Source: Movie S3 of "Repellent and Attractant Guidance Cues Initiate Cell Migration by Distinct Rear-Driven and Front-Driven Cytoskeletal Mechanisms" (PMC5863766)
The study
The authors film single Dictyostelium discoideum amoebae exposed to a steep gradient of an attractant (cAMP) or a repellent (8CPT, a cAMP analog). They follow the cell margins, F-actin and myosin II to ask how a non-polarized cell becomes polarized and begins to migrate.

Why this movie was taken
It is the attractant example in the F-actin part of the study. An aggregation-competent AX2 cell (used as wild-type) expresses GFP-ABP-120, the GFP-tagged F-actin-binding domain of ABP-120, which reports actin filaments. Cells were cooled on ice to lose polarity, then warmed on the microscope while cAMP flowed from a micropipette. The cAMP source is beyond the bottom of the screen, out of view. Left panel: transmitted light (DIC). Right panel: F-actin fluorescence of the same field, in grey (brighter means more signal). The white and black lines on the left are reference marks drawn by the authors for judging displacement of the cell margin. Confocal microscope, 63x objective, one frame per second, about 40 s in total. No clock or scale bar is shown.

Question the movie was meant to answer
Does the F-actin distribution change as the cell responds to cAMP, where and when, and how does this relate in time to movements of the cell margin?

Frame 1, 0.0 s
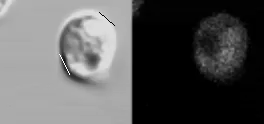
This aggregation-competent Dictyostelium amoeba is rounded and essentially unpolarized, with no evident leading edge built yet. Its margin is a smooth oval without a clear pseudopod, and GFP-ABP-120 is mottled through the cytoplasm with no continuous bright rim, so much of the probe is probably unbound and the cortical actin sparse or weakly labelled. The weaker patch on one side of the interior is probably the nucleus or a vacuole excluding the probe, and the stronger signal beside it probably reflects thicker cytoplasm rather than an actin front.

From other work, cAMP binds G-protein-coupled receptors spread over the whole surface, and the cell reads the difference in their occupancy across its length. Downstream Ras and Rac signalling drives Arp2/3-dependent actin assembly that pushes the front out, while myosin II contracts the rear. Chilling removed the pre-existing polarity, so any axis that appears should come from the gradient.

The reference lines sit on roughly opposite margins, one on the side nearer the source and one on the far side. They let us ask which margin moves first, and whether F-actin gathers there before, during or after that movement. At this moment neither margin shows a distinct F-actin enrichment.

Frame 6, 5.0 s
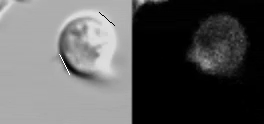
The cell is breaking symmetry: actin filaments are accumulating on the side facing the cAMP source, and a first small protrusion is forming there. GFP-ABP-120 shifts within 1-2 s toward the source-side half of the cell, then from 4 s concentrates in a patch just inside the white-line margin. A small, probe-containing bulge appears at one end of that region at about 3 s and widens by 5 s, with only a faint projection beyond the line in transmitted light. Enrichment therefore seems to lead protrusion by a second or two, though the early shift is diffuse and the lead is close to the frame interval.

The margin at the black line has not visibly retracted, so the front is starting before any detectable rear withdrawal. Not every other margin is still, however: the pole that most directly faces the source, next to the F-actin-rich region, draws in by nearly a tenth of a cell diameter from the first second, so the oval cell becomes rounder. It shows no F-actin enrichment; loss of a residual bulge left after cooling is one guess.

Local Ras/Rac-driven Arp2/3 assembly probably pushes the bulge out. The initial brighter flank has faded, supporting the view that it was not an actin front. Organelles also rearrange, which could reflect cytoplasmic flow or focus change.

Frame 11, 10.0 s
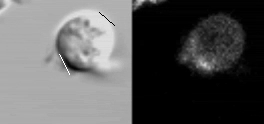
The amoeba is now extending its first pseudopod, while the far side has barely begun to yield. The GFP-ABP-120-containing bulge lengthens steadily from 5 to 10 s, by about a sixth of a cell diameter. In transmitted light it shows only as a faint projection past the white line, so it is probably a thin sheet close to the substrate.

The brightest F-actin lies beside the pseudopod's base, in a patch that stays in one place and intensifies at 10 s. The margin over it holds until about 8 s and then only creeps forward, so actin accumulation and protrusion do not match point for point. In other work, the actin-binding domain of ABP-120 (filamin) stays on the old cortex beneath a growing pseudopod as well as entering it (PMC2275727), so the patch may be that cortex rather than, or as well as, a second assembly site.

On the far shoulder of the source-facing pole the cell puts out another thin projection, which grows sideways from about 4 s and carries little GFP-ABP-120. It may be a competing pseudopod, or a thin foot left attached as the pole between the two keeps drawing in until about 8 s. The neighbouring flank also shifts inward by 10 s, without F-actin enrichment. The displacement at the black line remains marginal. The F-actin-rich front is thus extending first, though early myosin II contraction elsewhere cannot be excluded.

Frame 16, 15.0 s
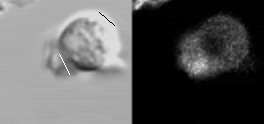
The amoeba is converting its narrow pseudopod into a broad leading lobe, while the rear still shows no net retraction. The margin over the F-actin patch, creeping since about 9 s, advances faster from 12 s, filling in beside the first projection. The patch itself dims slightly at 11-12 s and rebrightens from 13 s, but remains near the original cell margin until about 14 s and only then starts to shift outward into the lobe. Enrichment at this site thus precedes local protrusion by some 4-5 s. This sequence resembles other work in which the filamin actin-binding domain first marks the old cortex under a growing pseudopod and later the new cortex at its edge (PMC2275727); a second Arp2/3-driven assembly site merging with the first is the alternative.

The margin at the black line returns to where it began. The flank next to it moves outward by about a tenth of a cell diameter, past its starting position, so the earlier inward shift should not be read as the body being drawn forward. On that side the thin, weakly labelled projection reaches its greatest length at about 13-15 s, roughly a quarter of a cell diameter longer than at 3 s. The body may be rocking toward it because it is weakly attached elsewhere. Detectable rear contraction is therefore still absent, though myosin II itself is not visible here.

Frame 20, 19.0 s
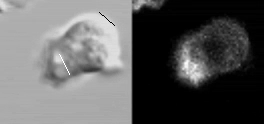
The amoeba is consolidating a single dominant front. GFP-ABP-120 brightens sharply in the source-side lobe, mostly between 15 and 17 s, then by 18-19 s extends as an arc along its outer edge toward the site of the first projection. The lobe's tip advances steadily throughout, by roughly a sixth of a cell diameter. Here F-actin build-up and protrusion run together, without a clear lead. Probably Ras/Rac-driven assembly is reinforcing itself in the lobe, though some brightening could come from the lobe thickening or from redistribution of the probe. The thin projection on the far shoulder, with little F-actin, stops growing and begins to shorten at about 19 s.

The rounded body also loses its sharp boundary with the lobe, and its granular contents spread toward it, which suggests cytoplasm is now flowing into the front.

The far margin near the black line starts to draw inward at 18-19 s, while the adjacent flank stays put. It shows no F-actin enrichment. This may be the onset of rear retraction, well after front extension, but it is still no larger than the earlier shift that reversed; myosin II contraction or passive pull could explain it.

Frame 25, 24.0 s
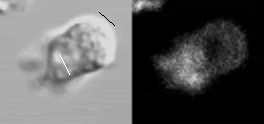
The amoeba's single leading lobe is splitting. A second pseudopod emerges from the lobe's flank at about 20-21 s and lengthens quickly through 24 s, pointing well to the side of the source direction, while the lobe's tip advances more slowly toward the source. It arises where the first small pseudopod had been, beside the F-actin arc seen at 18-19 s, so local actin build-up may have preceded it by a second or two. The projection itself carries only moderate GFP-ABP-120 signal, perhaps because it is thin or out of focus.

The lobe's dense F-actin is meanwhile dispersing: it narrows to a patch near the tip at 21 s, then dims and spreads through an enlarging front. Filament turnover or thinning could both explain this. The outline of the cell in the imaged plane is now nearly half again as large as at 10 s, so the amoeba is probably also flattening onto the substrate.

Rear retraction is now clear, because the gap at the black line has grown past any earlier shift. On the adjoining flank the thin, weakly labelled projection is withdrawn between 19 and 24 s, leaving only a corner, so the cell gives up this side as the other wins. Neither shows F-actin enrichment. Myosin II contraction is probable, but passive pull or release of an adhesion remains possible.

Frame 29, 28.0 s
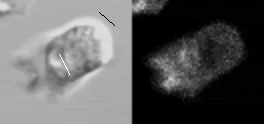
The amoeba is redistributing its actin assembly within a broadening front while its rear keeps being drawn in. The old F-actin patch near the lobe's tip fades by 25-26 s, and that tip then creeps forward only slightly. GFP-ABP-120 strengthens in the side pseudopod at 25 s, as that pseudopod continues to lengthen. From 26 to 28 s a new patch builds between the two and becomes the brightest site. A faint projection already existed there at 24 s, so F-actin enrichment here follows or accompanies protrusion rather than leading it. Filaments are probably disassembling at the old site while Arp2/3-driven assembly starts at the new one, although a focus change could contribute.

The margin at the black line and the adjacent flank both withdraw a little further, still without F-actin enrichment. The body and front now form one elongated outline, so the cell has a clear front-rear axis, although its front points obliquely to the source. Myosin II contraction probably contributes at the rear, but this marker cannot show it.

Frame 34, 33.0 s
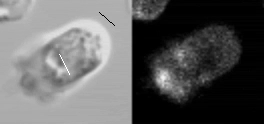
The amoeba is settling its competition between pseudopods: actin assembly concentrates at the site between them, and that site becomes the main advancing edge. The GFP-ABP-120 patch there brightens sharply at 29-30 s and stays strong. The notch separating it from the side pseudopod fills in mainly from 30 to 33 s, producing a rounded bulge in transmitted light. The strongest enrichment thus precedes the main local advance by about 1-2 s, although a faint projection already existed there.

Meanwhile the side pseudopod loses F-actin signal from about 30 s, and its tip stops and draws back slightly. Filaments there are probably disassembling as the middle site captures limited Arp2/3 activators or actin, though I cannot see that directly. By 33 s, weaker enrichment reaches from the patch toward the original lobe's tip, giving a more continuous front.

The rear margin keeps withdrawing from the black line, and its angular corner rounds off by 31 s, still without F-actin enrichment. This fits cortical tension, probably aided by myosin II, but detachment of an adhesion could also explain it.

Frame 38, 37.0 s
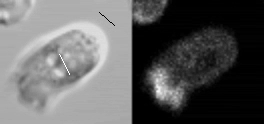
The amoeba is joining its competing assembly sites into one F-actin-rich front and turning that front toward the cAMP source. GFP-ABP-120 spreads along the margin from the middle patch toward the original lobe's tip, forming a near-continuous band by 35 s. The tip has resumed advancing from about 34 s, and its signal strengthens further through 37 s, so build-up and protrusion largely coincide here. Arp2/3-driven assembly is probably spreading sideways along the cortex, with gradient signalling favouring the source-facing end.

A smaller F-actin patch inside the body, near the white line, fades by 36 s, leaving the rest of the cell evenly dim. Filament turnover there may help concentrate probe at the front, though focus could contribute. The side pseudopod no longer stands out, and granular cytoplasm fills the front, giving one continuous elongated body.

The rear margin withdraws slightly more, still without F-actin enrichment, so the cell now seems to be translocating rather than only extending.

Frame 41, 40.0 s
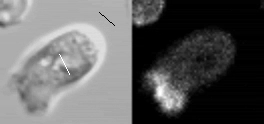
The amoeba is shifting actin assembly along its front toward the end facing the cAMP source. GFP-ABP-120 is strongest in the middle of the front at 38 s, then fills the source-facing lobe at 39-40 s. That lobe becomes blunter and fuller, its tip advancing only slightly, so build-up and expansion coincide within the frame interval. The side portion dims but persists as a small projection, with a shallow notch beside it by 40 s. Gradient-biased Ras/Rac signalling is probably favouring the source-facing site while filaments elsewhere turn over.

The rear margin withdraws a little further from the black line without F-actin enrichment, consistent with continued translocation; myosin II's role remains unseen.

Across the movie, F-actin usually accumulated at a front site as protrusion began or 1-2 s before, once 4-5 s before and once only after a faint projection had formed. Sustained withdrawal at the black line started some 15 s after the first pseudopod, and by now amounts to roughly a third of a cell diameter. Here the F-actin-rich front formed well before the rear moved, although the source-facing pole had drawn in briefly at the start and a weakly labelled projection on the far shoulder came and went.

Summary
In other work, cAMP receptor signalling is amplified into strong Ras and Rac activity at the presumptive leading edge, where actin polymerization makes pseudopods while actomyosin retracts the rear (PMC5997169). Here the cooled cell begins as an unpolarized oval with diffuse GFP-ABP-120 (0 s). F-actin gathers on the source-side half by 1-2 s, and a small pseudopod appears at about 3 s. A neighbouring F-actin patch, in place from 4 s, underlies a broad lobe that spreads out from about 9-12 s. Meanwhile the pole facing the source draws in (0-8 s), and on its far shoulder a thin projection with little F-actin grows (4-14 s) and is withdrawn (19-24 s). Sustained withdrawal of the far margin starts at about 18-20 s, after a small inward shift that reversed. The cell's outline in the imaged plane grows by about two thirds between 8 and 28 s, so it probably flattens as cytoplasm moves into the front. The lobe sprouts a side pseudopod at 20-24 s, and a third site between them dominates from 26 to 33 s. By 40 s F-actin is concentrated in the front, mostly in its source-facing lobe, and the cell is elongated and translocating. The front is probably maintained by repeated assembly and turnover, not by one fixed actin structure.

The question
Yes: F-actin changes from diffuse (0 s) to front-enriched (by 4-10 s), then shifts among sites within the front (24, 33 and 40 s). Enrichment starts 1-2 s before or together with the first protrusion, and about 4-5 s before the lobe's margin moves; later bursts mostly precede or accompany advance, but at 26-28 s a faint projection came before its patch. The rear withdraws from about 18-20 s without enrichment, so front extension leads sustained retraction by roughly 15 s. The movie answers clearly where F-actin accumulates and that the front moves well before the rear. It answers only partly whether F-actin precedes protrusion, because the first lead is close to the one-second interval, only one optical plane is shown, and it is one cell. It cannot show myosin II's role, nor explain the early inward movement of the source-facing pole.

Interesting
First, F-actin enrichment hops between neighbouring sites every 5-10 s, the side pseudopod stalls as the middle site brightens (30-33 s), and the poorly labelled projection on the far shoulder is given up as the lobe wins. A published model has pseudopods compete for a finite actin pool (PMC12088397). The hopping is fairly clear, the competition a guess. Imaging active Ras or Rac with F-actin in three dimensions, or locally inhibiting one site, would test it.

Second, a separate F-actin patch inside the body, beside a clear vacuole-like body near the white line, stands apart from the front from about 26 s and fades by 36-37 s. It could be an endocytic structure, a ventral adhesion focus, a remnant of the earlier front or an out-of-plane fold; filamin probes do mark macropinosomes (PMC2275727). Confidence is low; TIRF imaging with fluid dye or an adhesion marker would separate these.

Third, the probe's pattern here is nearly the reverse of one report. ABP-120 is filamin, and its actin-binding domain was often missing from the leading edge of chemotaxing cells while full-length filamin marked the sides and rear, although both entered new pseudopods (PMC2275727). Here the front is bright and the withdrawing rear shows no enrichment. The cell may be too newly polarized for the front to have lost the probe, or the construct and expression level may differ. The pattern is clear, its cause open; it also means that weak signal at the rear or in a thin projection does not prove filaments are sparse. Comparing this probe with Lifeact, LimE and fixed phalloidin staining, with labelled myosin II, over several minutes would decide.

